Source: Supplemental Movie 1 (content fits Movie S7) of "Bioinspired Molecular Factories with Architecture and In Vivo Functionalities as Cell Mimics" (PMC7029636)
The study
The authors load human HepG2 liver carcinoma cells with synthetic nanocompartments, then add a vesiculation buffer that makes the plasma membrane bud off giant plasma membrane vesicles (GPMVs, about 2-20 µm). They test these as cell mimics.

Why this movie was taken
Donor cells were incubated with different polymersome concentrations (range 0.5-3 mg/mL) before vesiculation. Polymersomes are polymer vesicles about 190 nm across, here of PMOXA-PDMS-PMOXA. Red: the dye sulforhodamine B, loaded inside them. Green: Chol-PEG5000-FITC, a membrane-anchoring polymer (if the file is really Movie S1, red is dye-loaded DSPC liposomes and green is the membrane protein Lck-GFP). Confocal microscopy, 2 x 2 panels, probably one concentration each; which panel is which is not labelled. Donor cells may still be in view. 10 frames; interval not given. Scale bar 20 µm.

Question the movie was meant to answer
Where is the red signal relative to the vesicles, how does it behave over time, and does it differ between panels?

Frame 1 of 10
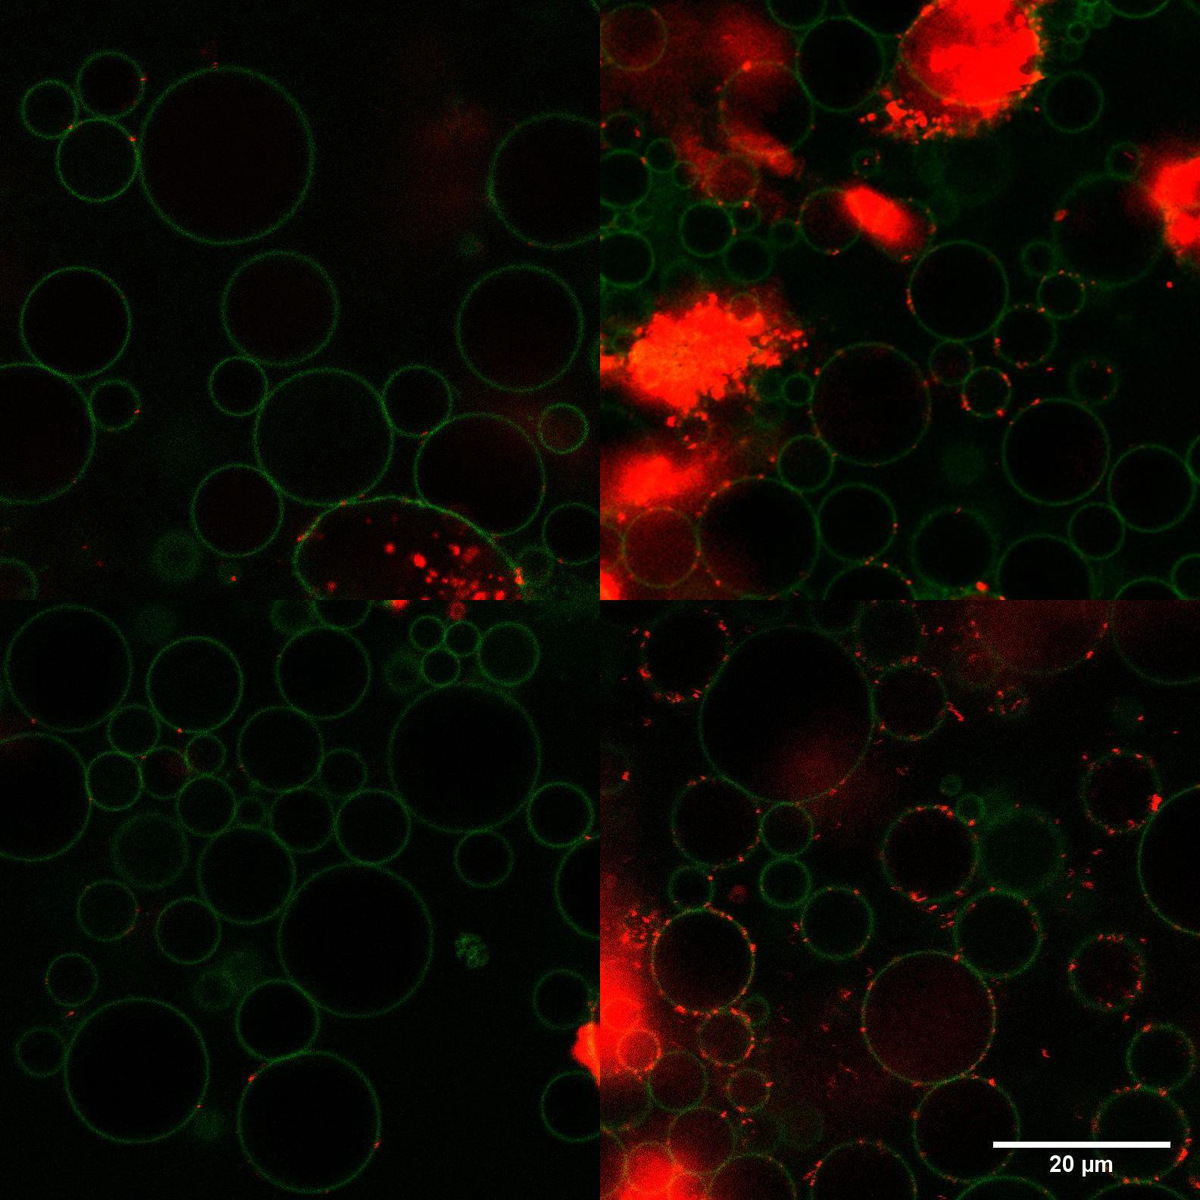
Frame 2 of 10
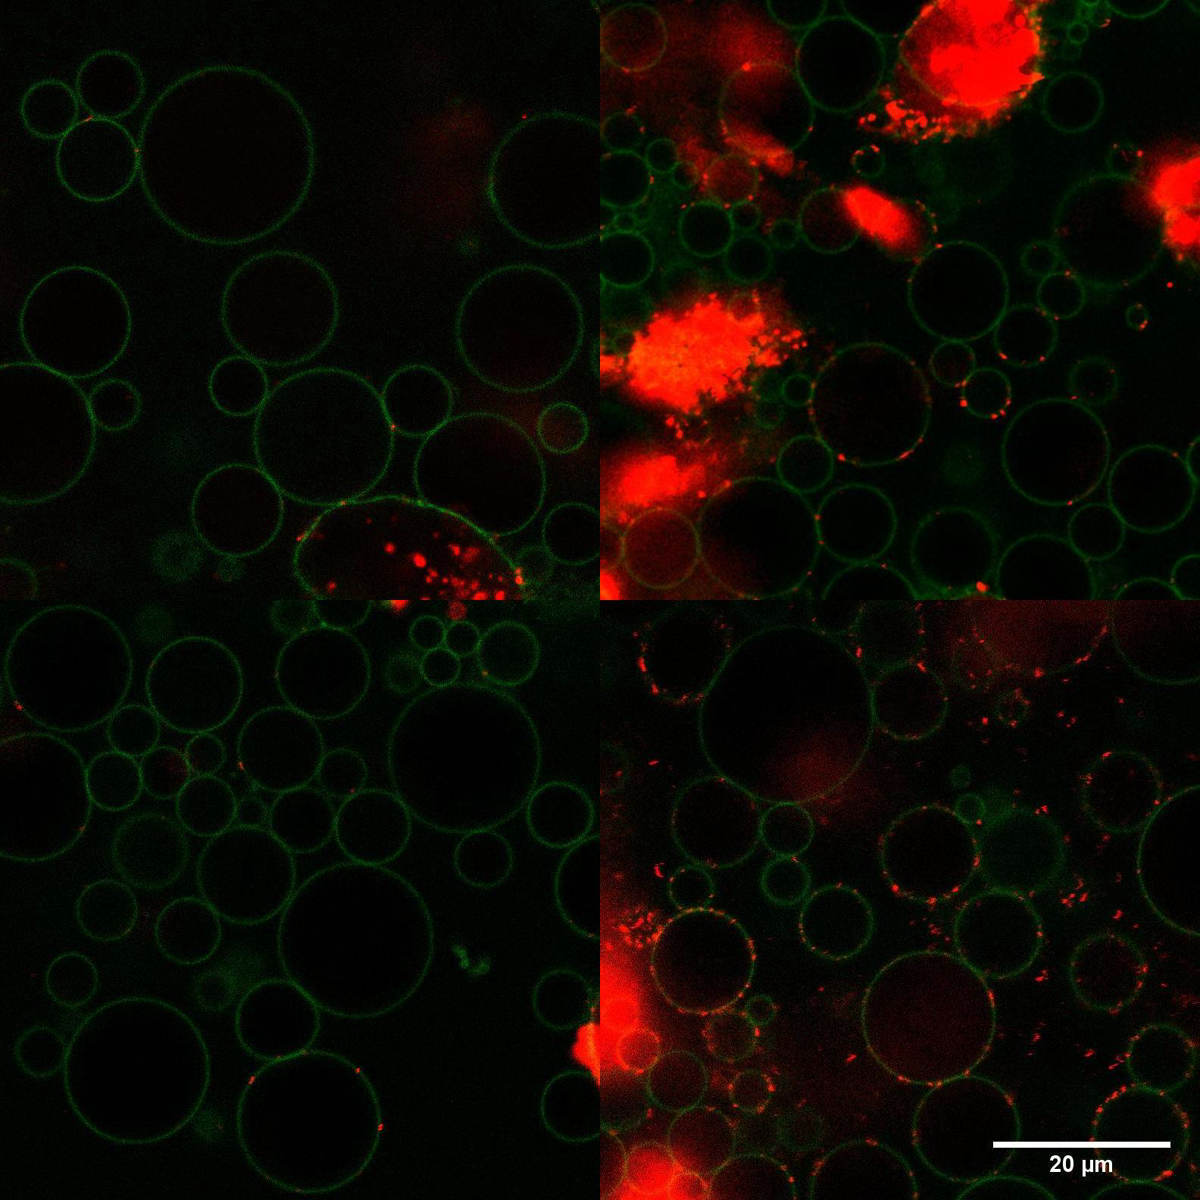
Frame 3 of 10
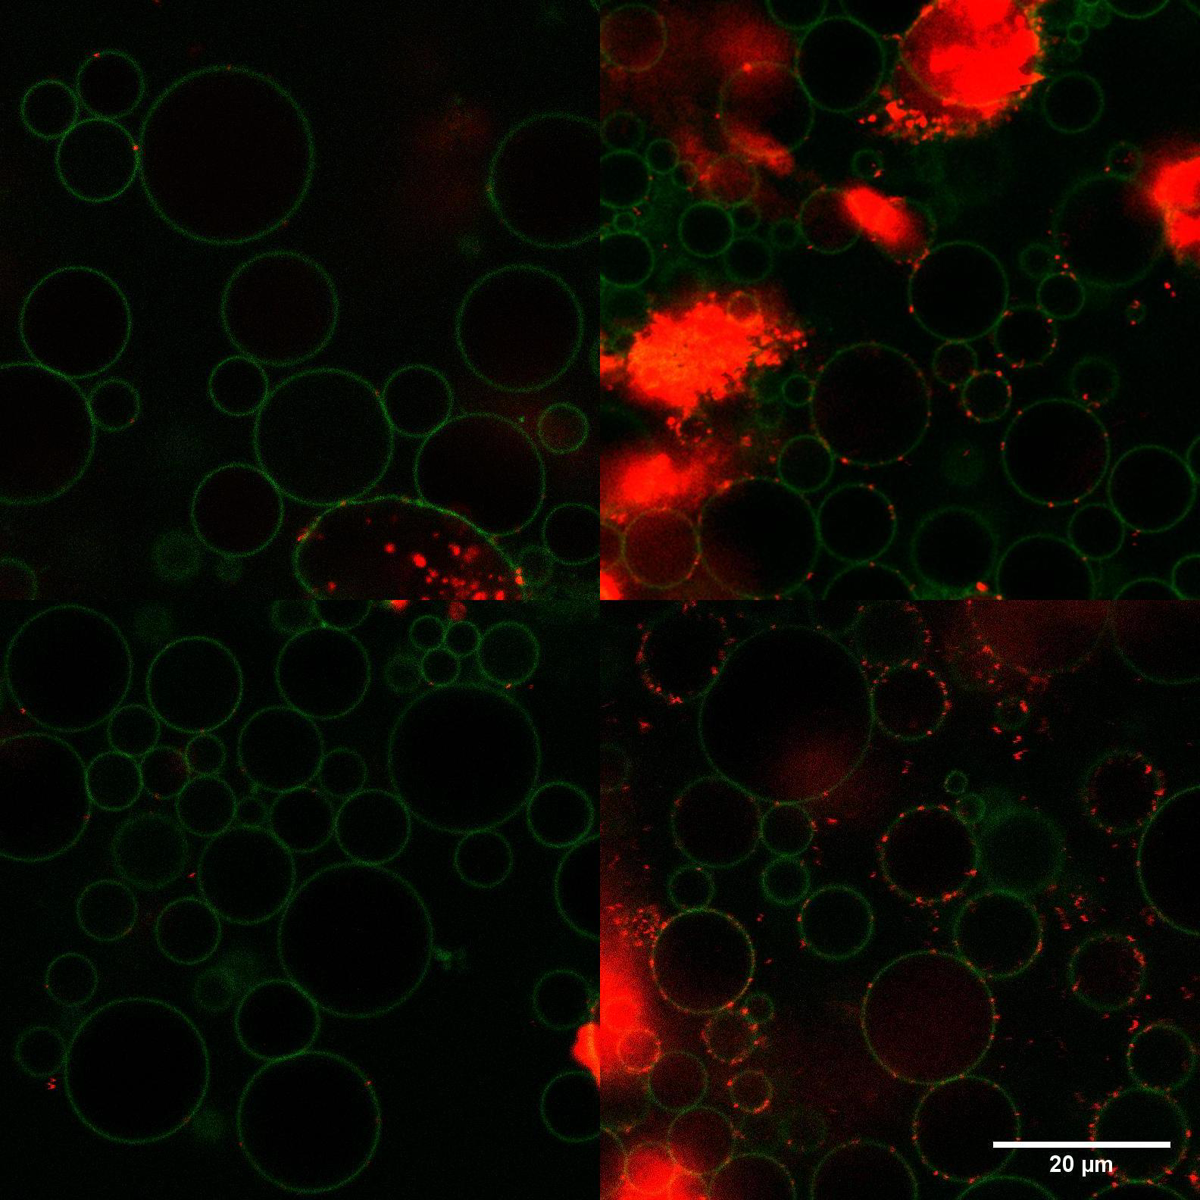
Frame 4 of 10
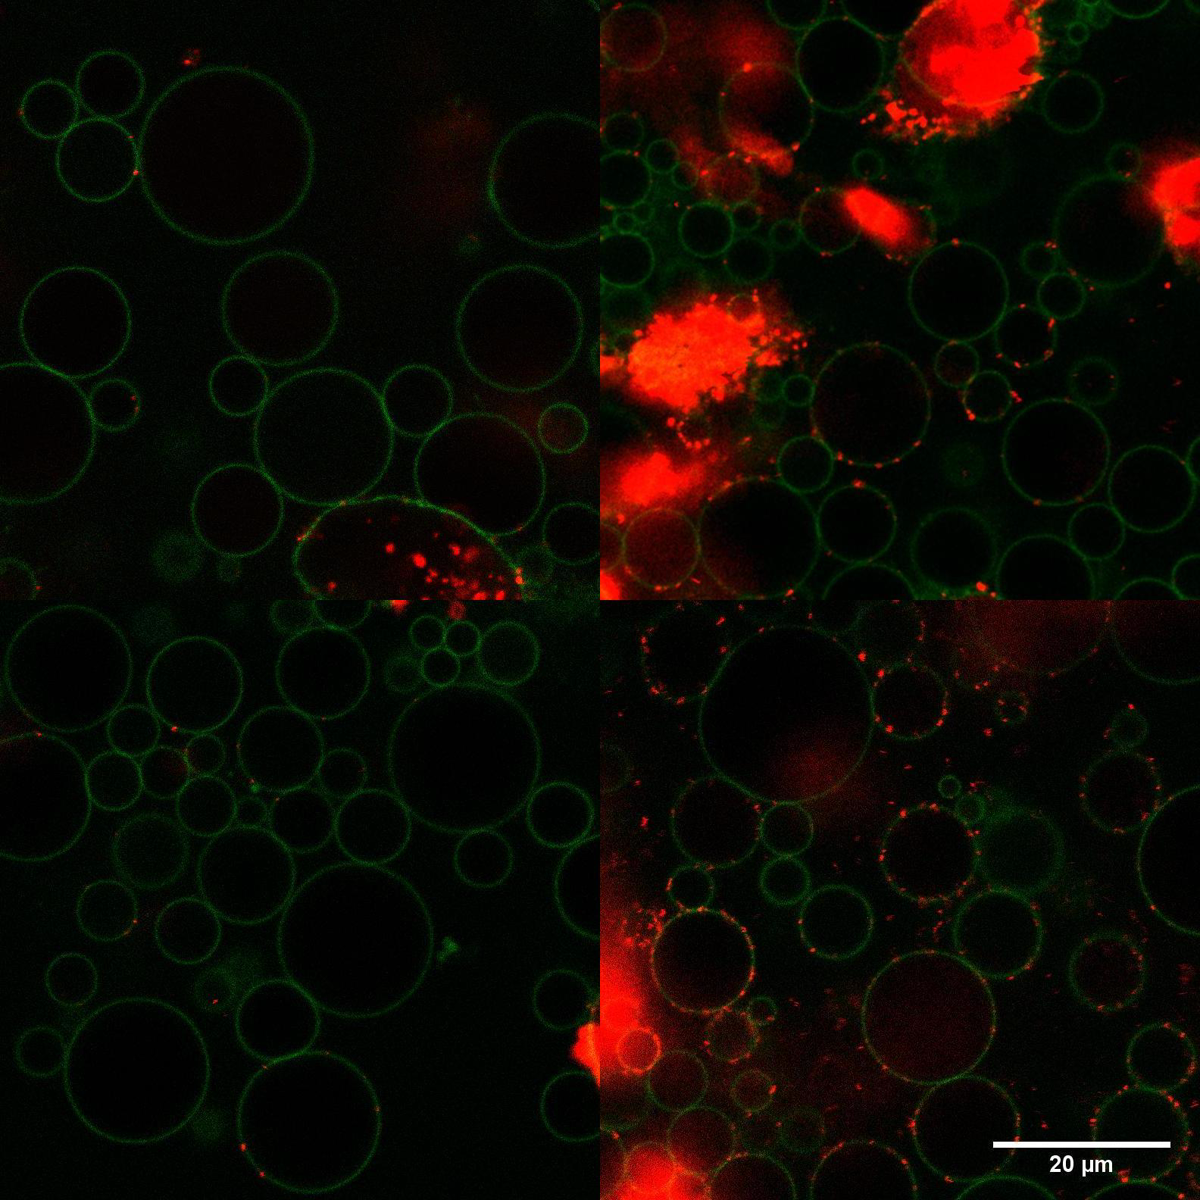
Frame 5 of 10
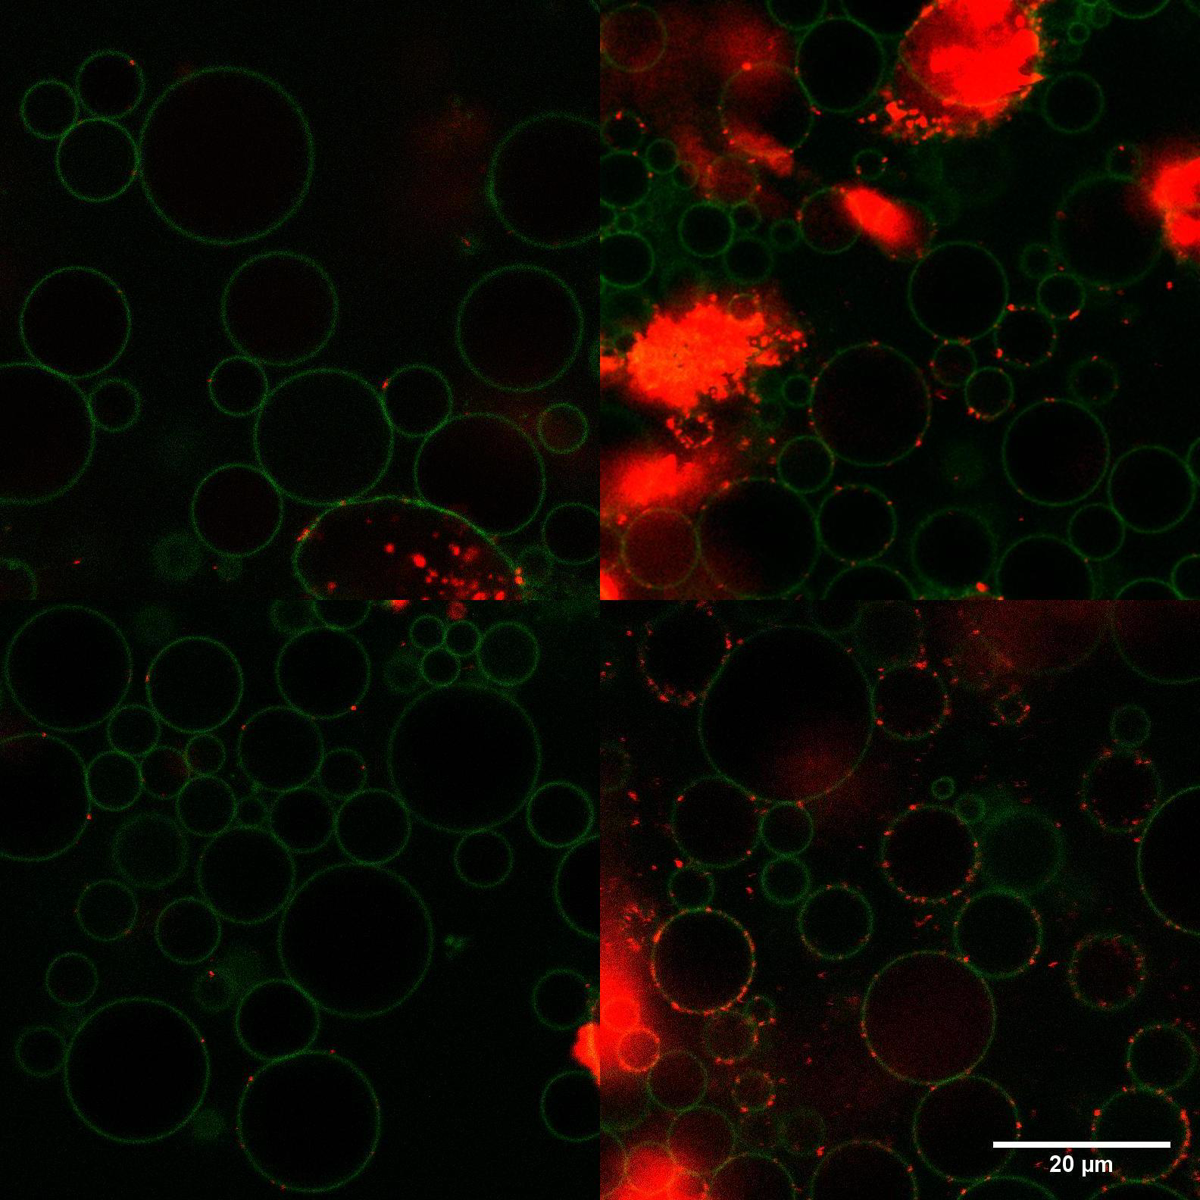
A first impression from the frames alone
Vesicles in one suspension keep their own level of polymersome decoration although individual puncta turn over almost completely. Seen: rim positions of sulforhodamine B puncta rearrange in every frame, yet decorated vesicles stay decorated and bare ones stay bare. In the sparse panel one vesicle carries 3-8 puncta in every frame while a similarly large neighbour has none. Size does not explain this, because both large and small vesicles can be bare. Established: GPMVs from one preparation can differ in membrane composition and phase behaviour. Inference: either each vesicle has its own affinity for the polymer particles, or each keeps a fixed number of particles acquired at budding that slide on a closed fluid membrane. The two predict different fluctuations: a fixed set should vary less than Poisson, while exchange with buffer should be near Poisson around a vesicle-specific mean.

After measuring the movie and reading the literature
Uneven particle loading of vesicles persists over time
In the two panels with the most particles, 13 of 29 measured cell-derived vesicles carried clearly more or fewer fluorescent polymer particles at the rim than the panel average over ten frames while most particles moved; the paper already plots the uneven loading, and the movie cannot show its cause.

What would settle the cause cannot be done with this movie: whole-surface counts, particles added to preformed empty vesicles, or quenching of outside dye. The variance and radial-position tests that could be run did not separate inherited from externally bound particles. The claim kept is descriptive.

Giant plasma membrane vesicles shed by polymersome-fed HepG2 cells carry unequal numbers of particles, and some keep their level over ten frames. The fields match Fig. S16A, so the file is Movie S7, with 0.5, 1, 2 and 3 mg/mL in the upper-left, lower-left, upper-right and lower-right panels. Of 66 in-frame vesicles, 18 depart from their panel's pooled rim density: 5/14 at 3 mg/mL, 8/15 at 2, 3/24 at 1 and 2/13 at 0.5. Vesicle identity explains 74%, 70%, 53% and 22% of the variance in that order, against shuffled limits of 6-9%. The effect is weak at 0.5 mg/mL, where the first and last frames do not correlate significantly (0.31, p=0.30). The clearest pair is at 1 mg/mL: a 15.9 µm vesicle with 4-9 puncta in every frame and a 17.3 µm vesicle with none. Puncta added synthetically to the bare rim were detected.

Puncta positions change between frames in 14 of 17 vesicles with at least three puncta. Turnover is not universal: four of 33 vesicles with at least one punctum hold a partly static rim signal. The largest 3 mg/mL vesicle is sparse, with 5-14 puncta per frame, rather than nearly bare, and two other low vesicles there are out of focus.

The expected variances of a fixed set and of exchange nearly coincide in one optical section, and merging of close puncta lowers the measured variance anyway. Most rim offsets are near zero, but five vesicles lean outward, which speaks against a purely inner location unless nearby free particles cause it. Free particles are common outside at 3 mg/mL and rare in lumens. The washes, Z-stacks and tracking favour inherited, inner-face particles, which I put at about 0.5. Another movie shows one liposome-loaded vesicle beside two that stay at background; no other polymersome movie could test persistence.

The paper already reports geometric loading and motion along the membrane and plots empty and heavily loaded vesicles at the same diameter. Figs 3, 4, S12 and S15 were also viewed. In what I read it does not follow the same vesicles over frames. Ten-frame persistence is what inherited loads would give, so the addition is small.

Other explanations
1) Exterior adhesion with exchange and vesicle-specific affinity (about 0.27). For: free particles outside, few in lumens, and outward offsets in five vesicles. Against: wash, no correlation with local free-particle density (LR rho 0.18, p=0.51, N=16), published Z-stacks. Neither exchange nor affinity was observed. Not excluded.
2) Mixture of inherited and outside particles, or local history near donor debris (about 0.15). For: UR distance correlation. Against: it runs opposite to exposure near debris (fewer near donor material), and LR, LL and UL show none.
3) Focus, size or counting artefact as the whole account (about 0.08). It explains v15 and v24 and compresses high counts; it does not explain the LL pair or the threshold-stable ICC.

The first reader's variance test has no power here. A fixed set sampled by one optical section gives expected variance/mean 0.80-0.96 for 10-16 µm vesicles (0.67-0.87 for 6 µm) against about 1.0 for exchange, with heavily overlapping ten-frame ranges. Observed medians of 0.43-0.67 look sub-Poisson, as a fixed set would, but Poisson puncta put through the same detector give 0.32-0.93.

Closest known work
PMC7029636 (source, opened at passages and figures): same experiment and fields; reports uneven single-plane loading not set by size alone and rim movement. Left as new: only that, in these ten frames, part of the vesicles keep their level (18/66 off the pooled level).
PMC3434441 (opened at search words): modelling paper that summarises ferritin and ribosome entrapment as power law, most vesicles empty; same over-dispersed loading, but self-closing nanoscale liposomes, no rim motion.
PMC10934252 (opened at search words): GPMV production, mentions nanoparticle cargo; no per-vesicle loading found in those passages.
PMC4464207 (search abstract only, not opened): anomalous solute crowding with many empty liposomes.
PMC4311713 (search abstract only, not opened): silica particle uptake by GUVs depends on particle size and membrane state; relevant to exterior adhesion, different system.

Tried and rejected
Variance test of fixed set versus exchange: no power, by simulation and synthetic puncta. Radial offset to decide the side: mostly undecided, five vesicles outward, biased by free particles. Size, green brightness, free-particle density, donor distance and focus as explanations of LR density: no significant correlation; donor distance significant only in UR. Combined analysis of other movies ran out of memory; only the liposome movie was then quantified.

